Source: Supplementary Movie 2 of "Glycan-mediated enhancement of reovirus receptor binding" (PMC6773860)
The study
The authors use atomic force microscopy, biolayer interferometry and single-particle tracking to examine how reovirus, through its attachment protein σ1, binds two cell-surface receptors, α-linked sialic acid and the protein JAM-A.

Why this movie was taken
It follows single virions on living cells with free sialic acid (1 mM Neu5Ac) present. The virus is T3SA+, a strain able to bind sialic acid. Two hamster cell lines, both expressing JAM-A, are co-cultured: CHO-JAM-A (sialic acid on the surface; unlabelled, grey) and Lec2-JAM-A (deficient in sialic acid; mCherry, red). Virions carry Alexa Fluor 488 (green); grey is the PMT channel. Drawn-on tracks are black for virions on CHO-JAM-A and white for virions on Lec2-JAM-A. Single-panel confocal view, focus kept on the upper cell surface, room temperature, cells chilled on ice beforehand. Recording began immediately after virus was added; one frame per 13.32 s for about 30 min. No clock or scale bar is visible in the first and last frames.

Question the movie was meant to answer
How do individual virions behave on each of the two cell types when free Neu5Ac is present?

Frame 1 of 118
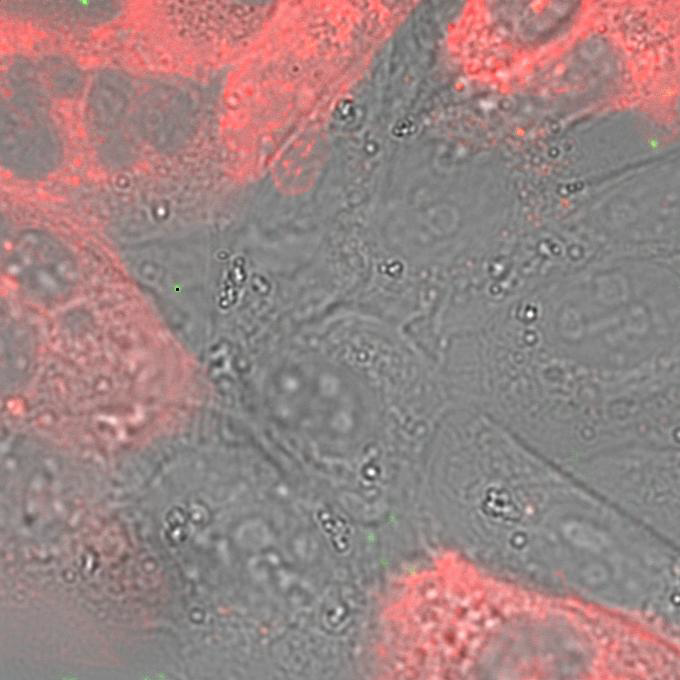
Reovirus T3SA+ is meeting two hamster cell types that both display JAM-A but differ in surface sialic acid. The virus reaches out with σ1, a trimeric fibre at its vertices. In type 3 reovirus, other work places the sialic acid site in the σ1 body and the JAM-A site in its head. Weak, plentiful sialic acid contacts are thought to hold a virion at the surface until it gains firmer JAM-A contacts, ahead of endocytosis (PMC11898697). CHO-JAM-A cells offer both receptors, whereas Lec2 cells, which fail to import CMP-sialic acid into the Golgi, offer essentially JAM-A alone. Free Neu5Ac should occupy the σ1 glycan site and so compete with sialic acid on CHO cells. It may not be only a competitor, because sialic acid binding is reported to extend σ1 and raise its avidity for JAM-A (PMC8041799).

At this moment the cells form a spread, nearly continuous layer, with unlabelled CHO cells directly abutting mCherry-positive Lec2 cells. Virus has only just been added, and only a few Alexa 488 virions lie in the focal plane, several near the CHO–Lec2 border. One in an unlabelled strip between Lec2 and CHO cells carries the start of a black track, which assigns it to CHO; no white track is evident. A single frame cannot distinguish a receptor-bound virion from one drifting past, and prior chilling has probably slowed uptake.

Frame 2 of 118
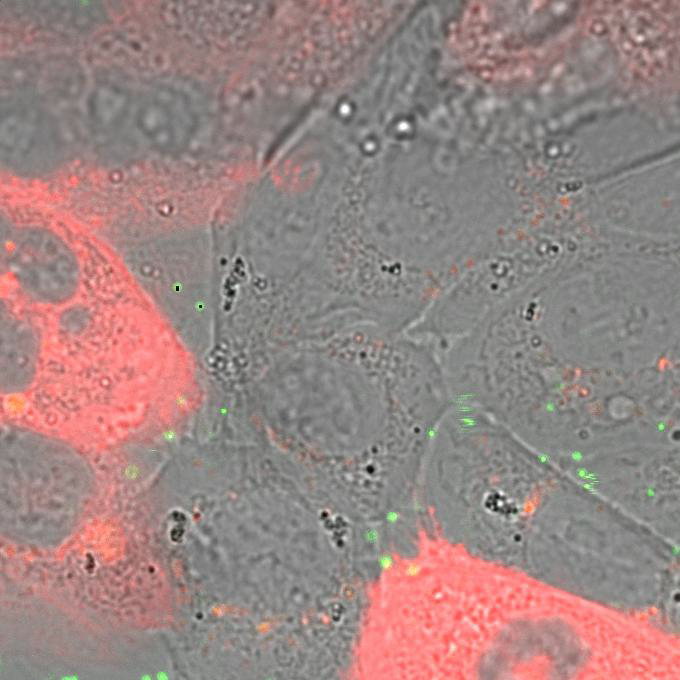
Some virions are already held in place on unlabelled surface, while others still move freely. The tracked virion has shifted only slightly in about 13 s, far less than a particle free in the medium would, so σ1 has probably engaged a receptor. A second tracked virion now sits beside it in the same narrow strip, which the tracks assign to CHO, although no nucleus or granules there show which cell lies beneath. The small group near the tip of the lower Lec2 cell also keeps its positions, which suggests attachment there too.

By contrast, some virions near CHO–CHO borders are smeared into stacked streaks, meaning they moved while being scanned. They are probably diffusing close to the membrane or held by brief, easily broken contacts. With Neu5Ac competing for the σ1 glycan site, JAM-A could account for the stationary ones, but residual sialic acid binding is not excluded.

Many more virions are visible, but focus also shifted, changing mCherry across the Lec2 cells, so the increase cannot be read as new binding alone.

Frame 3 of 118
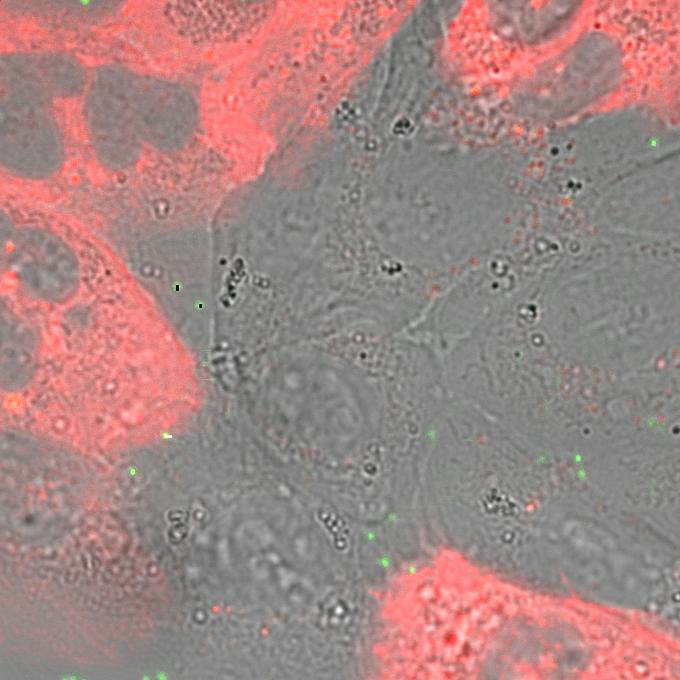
Several virions stay anchored beside and on both cell types, so a bond that survives free Neu5Ac is probably already in place. The two tracked virions in the narrow unlabelled strip between the Lec2 cells and the neighbouring CHO cell have scarcely moved. This strip shows no nucleus or granules, so it is probably a thin lamella rather than a whole cell, and exposed substrate is not excluded. A first white track now marks a virion at the tip of the neighbouring Lec2 cell, and it has shifted only slightly. Because that cell lacks surface sialic acid, JAM-A gripping the σ1 head is the likeliest tether. Similar confinement in the strip is what JAM-A binding alone would give, but two steps cannot separate the receptors.

The loosely held population is turning over: the streaked virions at the CHO–CHO junction have gone, probably having diffused away, while faint new streaks appear beside the Lec2 tip. The group near the lower Lec2 cell holds its positions.

Focus has shifted again, filling the upper Lec2 cells with mCherry around dark nuclei, so dimmer virions need not have detached or entered.

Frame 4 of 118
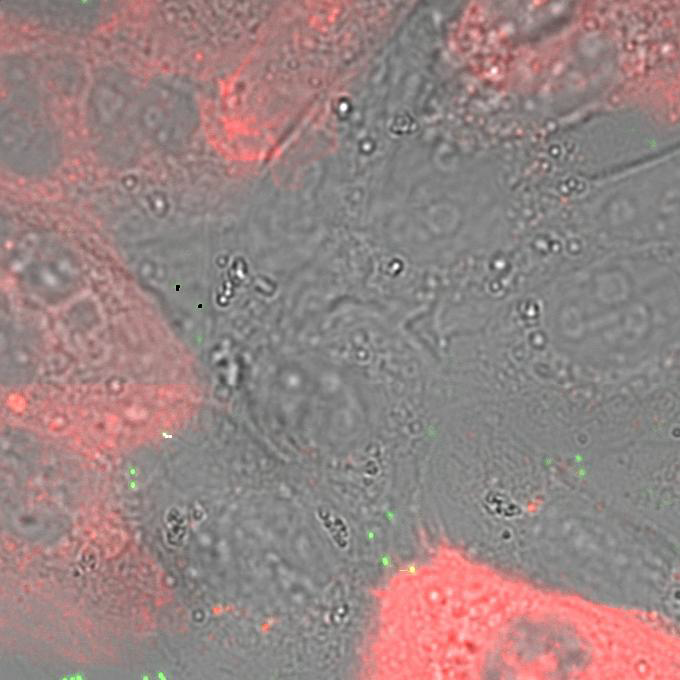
Firm attachment persists while other virions still come and go. The two tracked virions in the unlabelled strip and the one at the neighbouring Lec2 tip have barely moved, so after several intervals they look tethered rather than slowly diffusing. If the strip is CHO lamella, confinement looks alike with and without surface sialic acid, and JAM-A is the simplest shared anchor while Neu5Ac occupies the σ1 glycan site. Three virions are too few to settle it.

Most of the group near the lower Lec2 tip also stays put. A second virion now sits beside the bright one at the CHO–Lec2 border below the tracked Lec2 virion, probably a new arrival because its neighbour is equally bright in both frames. The streaks beside the Lec2 tip have vanished, consistent with a virion that never bound firmly, and a faint virion lies nearby.

Focus changed again, even partway through the scan, so the dimmer mCherry and fainter tracked virions do not indicate protein loss or uptake.

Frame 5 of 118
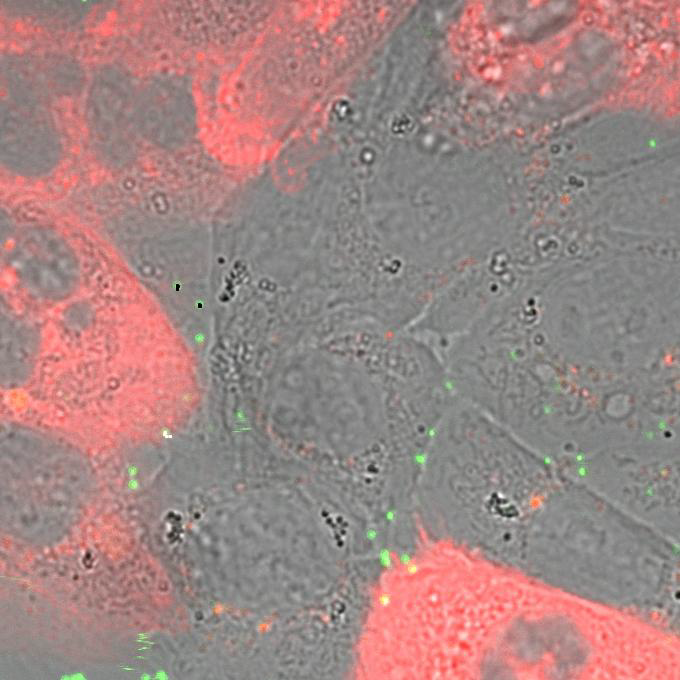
Firm tethering survives, and the return of focus shows that the fainter virions had not been lost. The two tracked virions in the unlabelled strip and the one at the Lec2 tip remain almost fixed. A third, untracked virion in that strip brightens in place, so it was probably already bound. This adds to the case for an anchor that free Neu5Ac does not remove, most simply JAM-A, although the strip itself is not proven to be cell surface.

New virions are also reaching the surface. One now sits on the edge of the lower Lec2 cell and another beside the group at its tip, though some of these could have been out of focus before. Others are not yet held: jagged streaks near the lower-left Lec2 cell and beside a CHO–CHO contact show virions shifting between scan lines.

Several virions line CHO–CHO borders. JAM-A can concentrate at cell contacts in epithelia, but here the focal plane may simply favour these thin margins.

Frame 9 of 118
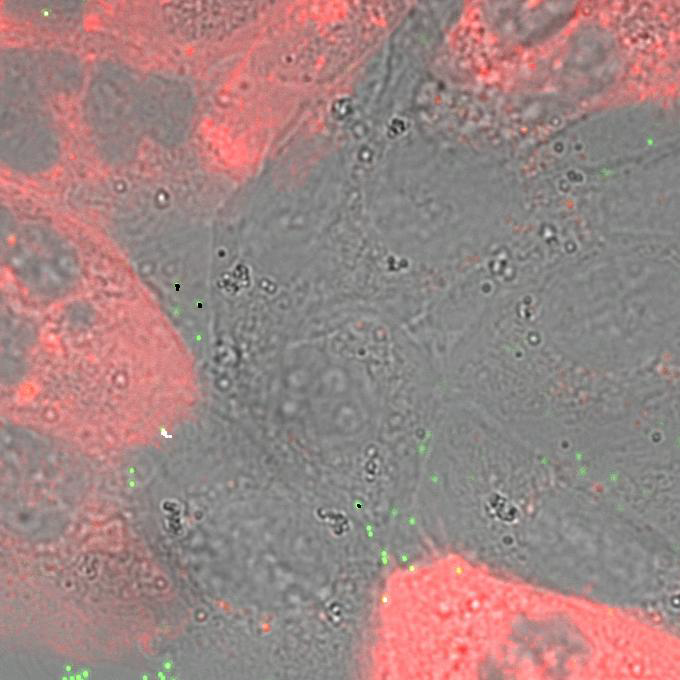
Over about 53 s, firm attachment builds up one virion at a time, while most other encounters fail. The two tracked virions in the unlabelled strip do not move measurably, and the virion at the neighbouring Lec2 tip only jitters. New virions appear and then hold their places: one at the margin of the upper-left Lec2 cell, one on the edge of the lower Lec2 cell, and one on the CHO cell beside that tip, which now carries a third black track. Lasting capture where mCherry marks a cell without surface sialic acid fits JAM-A binding the σ1 head, though both Lec2 virions lie at cell margins, where an anchor beneath the cell is not excluded.

Failed encounters also occur on both types. Streaks, from virions moving during the scan, show up over CHO cells and once over an upper Lec2 cell, each gone by the next frame. Brief contact therefore need not reflect residual glycan binding; virions probably just diffuse past or miss JAM-A.

Virions along the CHO borders dim as focus shifts, so detachment or uptake cannot be inferred.

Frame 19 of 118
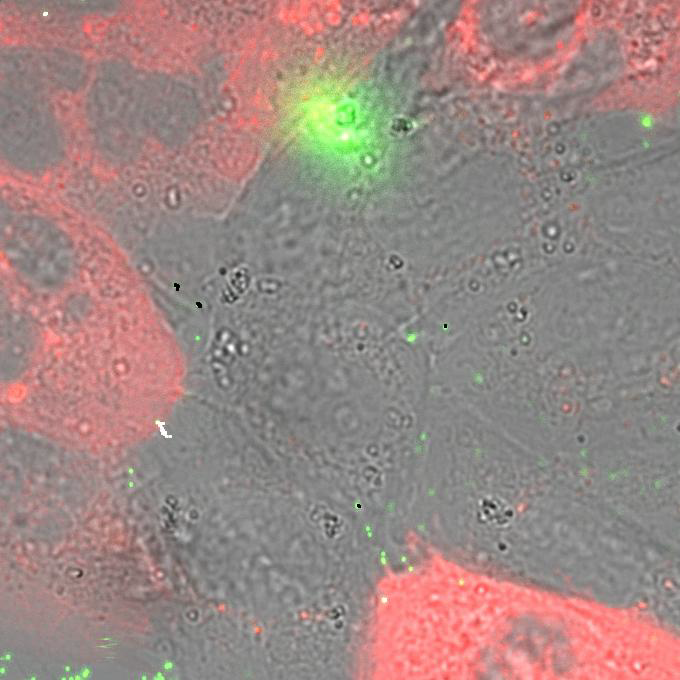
Virions on both cell types stay tethered for about 133 s more, and one now appears to ride with its host membrane. The virion at the Lec2 tip shifts inward, lengthening its white track, as the mCherry-filled margin there also draws back. It is probably bound to a receptor, likely JAM-A, that is carried by the moving cell edge, although slow diffusion with the receptor or a focus change could contribute. Its displacement therefore need not mean a weaker bond. The three earlier tracked virions on CHO cells hardly move.

Capture continues slowly: a virion on another CHO cell gains a black track and stays put. A larger spot beside it wanders locally without leaving, so it may be a small aggregate held by few bonds. Fresh streaks near the lower-left Lec2 cell show a virion still moving.

The diffuse Alexa 488 glow at the upper CHO–Lec2 border arrived from outside the field, so it is probably a virus clump or labelled debris drifting above focus, not a burst of binding.

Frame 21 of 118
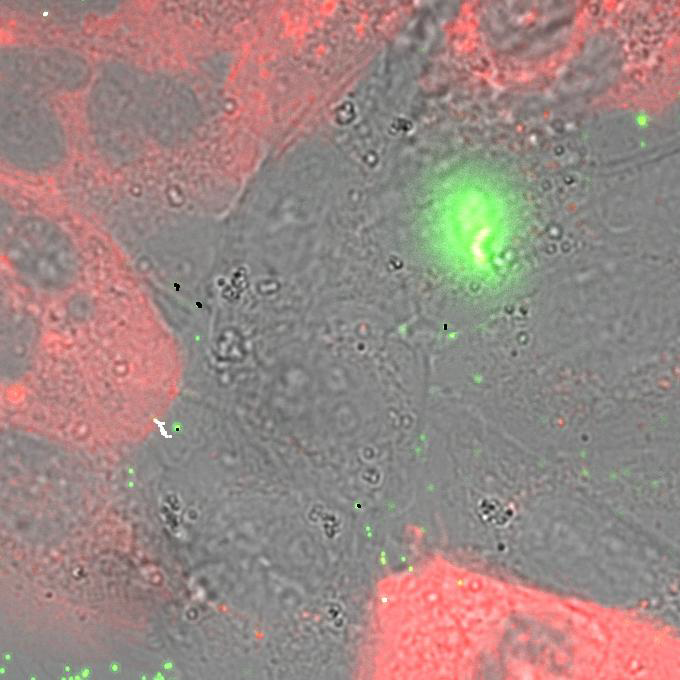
Attachment grows by two more virions in about 27 s while the virions already tethered stay put, so capture continues with Neu5Ac in the medium. One virion settles on unlabelled surface just beyond the tracked Lec2 tip and starts a black track. The Lec2 margin covered this spot a few minutes earlier, so the virion may sit on CHO lamella or on newly exposed substrate, and a single position cannot yet show firm binding. Another appears in the smooth, mCherry-poor gap beside the lower-left Lec2 cell and holds for two frames, close to where streaks had shown a moving virion, so the same particle may have been caught. The Lec2-tip virion creeps slightly farther inward. Brief streaks over CHO cells vanish within one frame, as expected for failed encounters.

The suspected small aggregate on the CHO cell dims, and a spot appears on the other side of its tracked neighbour. It may have shed virus, or another particle may have arrived.

The large glow sweeps across a CHO cell while the granules beneath stay put, supporting unbound material drifting overhead. Its core also gives mCherry-channel signal, so cell debris carrying virus is plausible, although detector saturation or bleed-through could contribute.

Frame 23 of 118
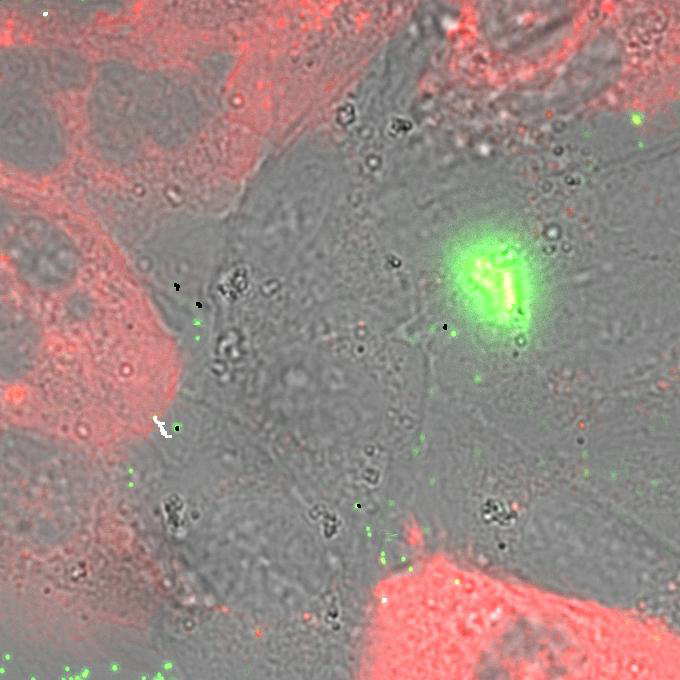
Capture remains one-by-one and reversible until a firm bond forms. The virion just beyond the Lec2 tip now keeps its position over three frames, so it is probably bound, through JAM-A if the surface there is CHO membrane. The pair near the lower-left Lec2 cell also holds. In the unlabelled strip, another virion appears between the tracked virion and its untracked neighbour, but its slightly jagged image suggests it is only just arriving. A streak near the lower Lec2 tip shows one still moving.

The suspected aggregate at the CHO–CHO junction brightens again, then is gone, leaving only faint streaks nearby. Its earlier dimming was therefore probably motion or a focus change rather than shedding, and its weak hold may finally have failed. The spot across from it, beside the tracked virion, stays put.

The large mass drifts farther over the CHO cell, its core sharpening and changing shape, so it is probably tumbling and sinking toward focus, with no sign of binding yet.

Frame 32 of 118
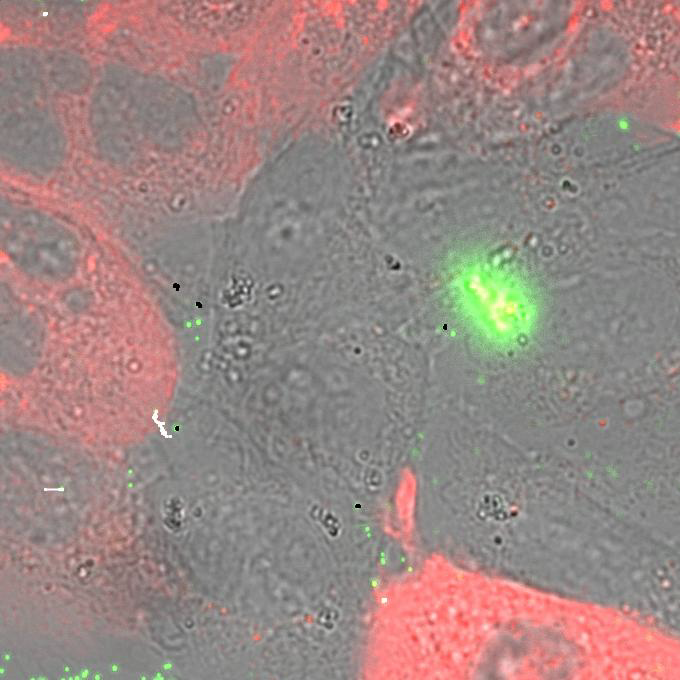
Capture continues over about 120 s. In the unlabelled strip, the virion that seemed to be just arriving has held, and another settles beside it, leaving three untracked virions near the immobile tracked pair. On the lower-left Lec2 cell, a virion gains a white track with one relatively long sideways step, then stays near its new position. It was probably weakly held or still diffusing before firmer JAM-A contacts formed. A small spot comes and goes at the CHO–CHO junction where the suspected aggregate had been, so firm binding was not reached there.

The lower Lec2 cell pushes a slender mCherry-filled process across the unlabelled surface beside it, probably by actin-driven protrusion, while the virions at its base barely shift. A bright spot at the upper-right CHO–Lec2 border creeps steadily in one direction, suggesting transport with the membrane rather than free diffusion.

The large mass has nearly stopped travelling, though its core still changes shape and its halo tightens. It has probably settled closer to the CHO surface, which need not mean receptor binding.

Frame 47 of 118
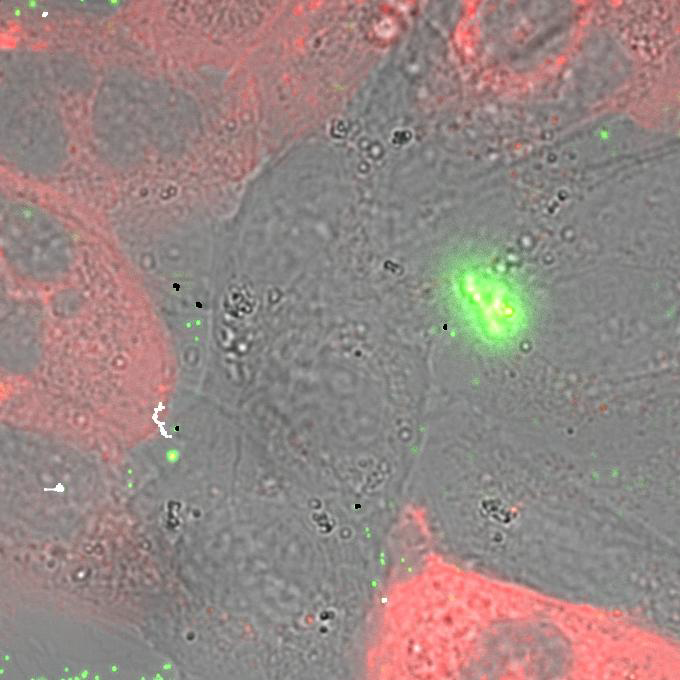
Attachment stays firm over about 200 s, even while a Lec2 cell reshapes its edge beside bound virions. The process on the lower Lec2 cell fans out into a thin mCherry-containing sheet, then its tip draws back, probably a lamella that advanced by actin assembly but failed to hold. Virions at its base keep their positions although the sheet reaches over some of them, so they are not carried with it. They may be held by adjoining CHO membrane, by a stable part of the Lec2 cell, or by the substrate beneath.

The virion at the neighbouring Lec2 tip creeps only slightly farther, and the one that stepped sideways on the lower-left Lec2 cell now jitters locally, supporting firmer capture after its early move. Tracked CHO virions remain fixed. The bright spot at the upper-right border keeps creeping the same way, consistent with membrane-coupled transport.

A larger, brighter particle has newly appeared near the CHO–Lec2 junction and stays for several views. It is probably a virus aggregate, and not yet proven bound. The large mass stays settled.

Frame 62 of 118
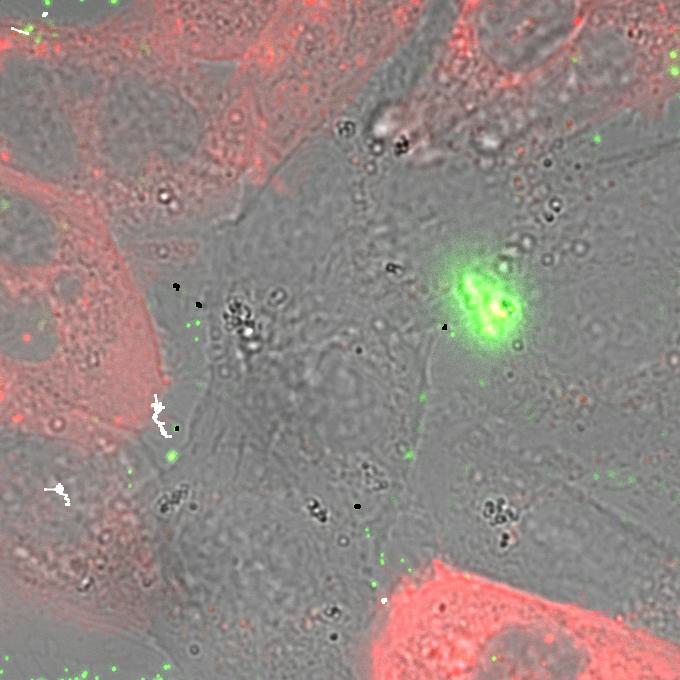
Lec2 cells remodel their edges over about 200 s, and this helps separate virus movement from membrane movement. At the upper-left Lec2 cell the margin draws back past a virion marked with a white track, which does not move and is left on smooth surface with almost no mCherry. It is therefore no longer held by visible Lec2 membrane; substrate, a thin fibre or another cell's lamella could hold it. The lower Lec2 process also withdraws completely, and the virions beside its former base keep their positions, so the same alternatives apply to them. Along its other border the upper-left Lec2 cell extends a small mCherry-filled ruffle.

Virions still over mCherry include the more mobile ones. The Lec2-tip virion moves again along its margin, which has itself drawn back, consistent with receptor-bound transport. The virion on the lower-left Lec2 cell makes another short excursion after its local jitter, so my earlier reading of settled, firmer capture was too strong. It may be diffusing with JAM-A or changing partners. A new white track also crosses a short distance on the upper-left Lec2 cell, among several nearby particles.

Tracked CHO virions stay fixed, and the larger particle near the CHO–Lec2 junction has held, so it is probably bound. Brighter spots at a CHO–CHO border could be new captures or focus.

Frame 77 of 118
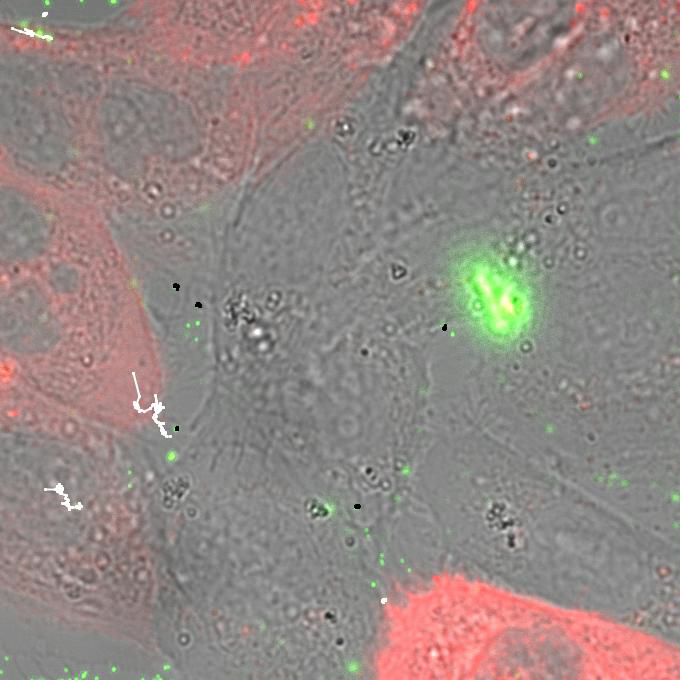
Virions lying over Lec2 cells are now moving more freely than the other tracked virions. Over about 200 s, the Lec2-tip virion leaves the margin, moves inward over the cell and then takes a step late on that is several times its usual one, while the margin barely shifts. Edge movement alone therefore no longer explains its path, as I had suggested; it may be diffusing with JAM-A, following flow of the cell's upper surface, or briefly letting go and rebinding. Its signal is faint at the new end, so a link to another particle is also possible. The virion on the upper-left Lec2 cell shuttles along the border, close to other particles, and the lower-left one wanders farther.

The white-marked virions that stay put are at or beyond Lec2 margins. The one beside the lower Lec2 cell holds as that edge draws back into a spiky fringe, and may sit on a retraction fibre, CHO membrane or the substrate.

Tracked CHO virions remain fixed, but three of the five lie in smooth surface beside the Lec2 tip that shows no nucleus or granules, so location rather than cell type may explain the difference. A new particle holds on the upper Lec2 cell, and another appears late by CHO granules. The upper-left Lec2 ruffle briefly thickens with mCherry, then collapses.

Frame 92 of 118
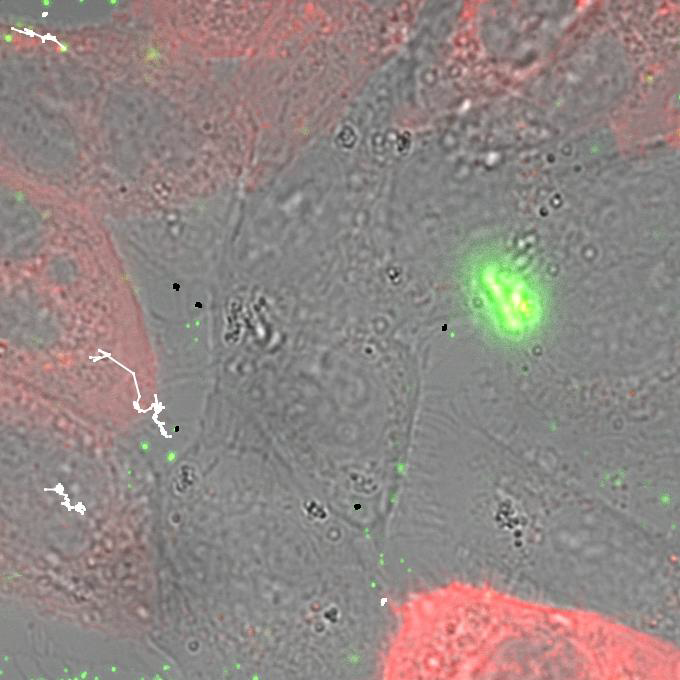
Capture and mobility on Lec2 cells continue over about 200 s, while tracked CHO virions stay fixed. The Lec2-tip track takes an even longer inward step early on, makes a short local excursion, and then stops growing. Signal is faint just after that step and clearer during the excursion, and no virion is clear at the track's end afterwards, so it may have detached, left focus or been taken up, and a link between two particles is not excluded. The upper-left Lec2 virion travels farther along the border, whereas the lower-left one now only jitters.

Near the Lec2 tip, a smeared, moving virion appears and then holds beside the larger particle, which is capture seen almost directly. Another particle settles on the upper-left Lec2 cell. By contrast, the one by the CHO granules is no longer evident, so its binding was not shown.

The upper-right Lec2 cell advances a broad mCherry-filled lamella, probably by actin assembly. The lower Lec2 edge recedes enough to leave its marked virion outside the mCherry-filled margin, yet the virion does not move. It is therefore anchored to something that did not retract: substrate, a fixed retraction fibre or CHO membrane.

